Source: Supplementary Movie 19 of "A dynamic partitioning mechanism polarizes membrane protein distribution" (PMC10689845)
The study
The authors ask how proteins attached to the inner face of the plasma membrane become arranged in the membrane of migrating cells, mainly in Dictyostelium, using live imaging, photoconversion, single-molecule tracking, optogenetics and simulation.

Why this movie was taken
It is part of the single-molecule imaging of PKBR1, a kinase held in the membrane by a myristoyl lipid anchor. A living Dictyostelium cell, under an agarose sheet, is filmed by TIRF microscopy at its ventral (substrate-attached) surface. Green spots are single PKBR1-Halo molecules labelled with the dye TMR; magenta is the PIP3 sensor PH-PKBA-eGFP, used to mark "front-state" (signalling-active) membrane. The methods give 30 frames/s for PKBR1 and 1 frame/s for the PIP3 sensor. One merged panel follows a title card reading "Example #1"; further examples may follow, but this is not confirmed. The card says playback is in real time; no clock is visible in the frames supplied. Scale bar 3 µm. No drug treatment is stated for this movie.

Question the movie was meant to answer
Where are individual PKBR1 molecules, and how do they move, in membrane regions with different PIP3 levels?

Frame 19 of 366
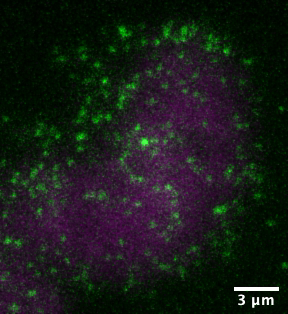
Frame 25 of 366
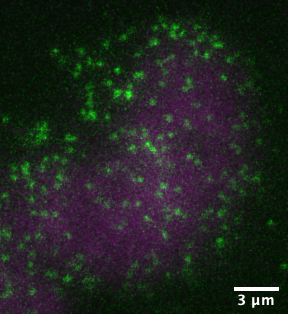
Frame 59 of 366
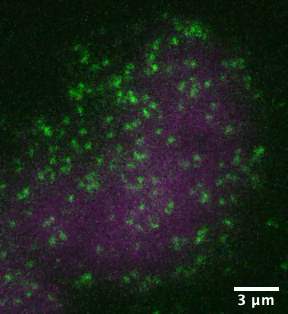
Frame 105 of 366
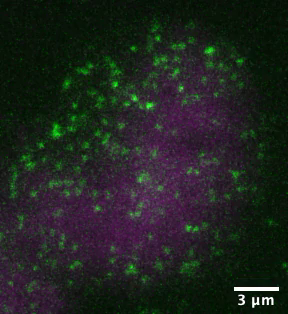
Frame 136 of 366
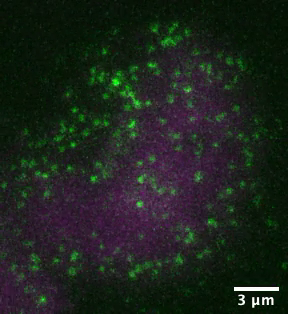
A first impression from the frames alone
PKBR1 moves more slowly in back-state membrane, a difference larger than its density bias. The frames show brighter, denser, better-defined PKBR1 spots in the PIP3-poor indentation and fainter, hazier ones in the band. The notes estimate about 0.12 versus 0.28 µm²/s, while density differs only 1.2-1.8 times. Established knowledge: a myristoyl anchor alone gives no reason to sense PIP3 directly. Inference: PKBR1 is sorted without being excluded, by reversible binding or a slower environment in back-state membrane, so a roughly twofold mobility difference could help sustain a pattern over seconds although molecules mix continually. The second cell does not repeat it (0.2-0.3 µm²/s everywhere), perhaps because its PIP3-poor membrane is nearly all rim.

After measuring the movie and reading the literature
PKBR1 mobility difference: paper's own central result
In this film a membrane-anchored kinase is denser where the lipid signal PIP3 is low, but the claimed twofold slowing there appears in neither of the two filmed cells when molecules are tracked, and a smaller slowing, pooled from many tracks, is already the source paper's main finding.

PKBR1 is a kinase held on the inner face of the plasma membrane by a myristoyl anchor. The first reader proposed that single molecules diffuse about half as fast in PIP3-poor (back-state) membrane as in PIP3-rich membrane of the first cell, a contrast larger than the density bias.

Tested by tracking, the twofold slowing appears in 0 of 2 cells. In cell 1 the indentation gives 0.334 and the band 0.356 µm²/s, ratio 0.94 (0.75-1.15). In cell 2 PIP3-poor membrane away from the rim is not slower (1.07, 0.94-1.23). Simulated movies with a twofold or greater mean difference return 0.35-0.48 in 4 of 4 runs, so it would have been seen.

Some results do lean the reader's way. In cell 1 the ratio is below 1 in every setting tried, low versus middle PIP3 gives 0.84 (0.69-1.02), and one two-second window gives 0.291 vs 0.437, although another reverses. However, simulated movies with no difference at all return 0.89-0.99, because crowding biases dense regions slow, and the paper's own fractions return 0.79-0.92. One cell therefore cannot resolve the small published effect. At matched brightness the indentation is not slower. In both cells PIP3-poor rim tends to look slower, significantly so only in cell 2; cause untested.

The density part holds: 1.5-fold in cell 1, and similar away from the rim in cell 2 with the stricter threshold, but not with a loose one.

The paper makes this claim as its central result. Fig. 5d shows this cell with its tracks and says molecules move slowly in back regions; Fig. 5f-g plots the difference. Supplementary Table 2 shows that the diffusion states hardly differ, while the slowest share is 0.17 in back and 0.09 in front, a mean ratio of about 0.77 by my arithmetic. The reader's mechanism, reversible binding in the back state, is what the authors model, and reviewers raised binding versus viscosity. PTEN in the same organism follows the same pattern of fixed states with a shifted slow share.

So the finding is the paper's own, overstated in size here. Seen: the density bias and the absence of a twofold contrast in two cells. Untested: binding, topography, an inert anchor, the same patch through a wave, and variation between cells. The reader's numbers probably reflect a few bright persistent spots and crowding, which is inference.

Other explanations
1) Uniform twofold slowing of all molecules in back-state membrane (about 2%). For: ratios mostly just below 1 in cell 1. Against: 4 of 4 mixture simulations with that effect return 0.35-0.48, and the paper's D values barely change between states.
2) No mobility difference at all; the pooled result partly reflects crowding, immobile dye or region choice (about 13%). For: the observed 0.94 equals the equal-mixture simulations (0.89-0.99), cell 2 interior is 1.07, and denser regions are biased slow by my tracker. Against: 38,641 back and 15,386 front data points with non-overlapping intervals for the slow share. Those intervals treat steps as independent; the authors' tracking is semi-automatic with their own software, so my tracker's bias need not apply to it.
3) Contact or topography making spots brighter and slower in the indentation (contributor only). For: spots are brighter there. Against: D is not lower at matched brightness; the authors argue ventral waves carry no folds. Not closed: no inert anchor was tracked.
4) Edge geometry. For: low-PIP3 rim is slower than high-PIP3 membrane in cell 2 (0.78, 0.62-0.95) and leans that way in cell 1 (0.87, 0.71-1.01). It cannot explain the indentation claim, which excludes the rim.

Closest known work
PMC10689845 (opened, passages and figures): same cell, same protein, same claim and a reversible-binding model. What differs: the published effect is a shift of the slow share, not a twofold mean-D change. Nothing biological is left as new.
PMC3542079 (opened, passages): PTEN in Dictyostelium, three states with similar D in anterior and posterior, slow share 0.639 posterior vs 0.342 anterior; a protein that exchanges with the cytosol.
PMC10022678 (opened, passages): 27 transmembrane proteins in Dictyostelium with three diffusion states; the passages read do not split by front or back.
PMC6203803 (search abstract only): PIP3 suppresses the stable PTEN binding site, using lateral-diffusion data.

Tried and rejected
Loose detection (threshold 8): many noise spots, cell outline too wide. Thresholds 14 and 20 with link limits 6, 8 and 10 px: absolute D in the indentation moves 0.26-0.38, the ratio hardly. Splits by PIP3 class, rim, brightness, time window and cell centre. Linking-free autocorrelation. Single-state and mixture simulations; the mixture set showed that my tracker biases dense regions slow. Movie 1 two-panel correlation: invalid.

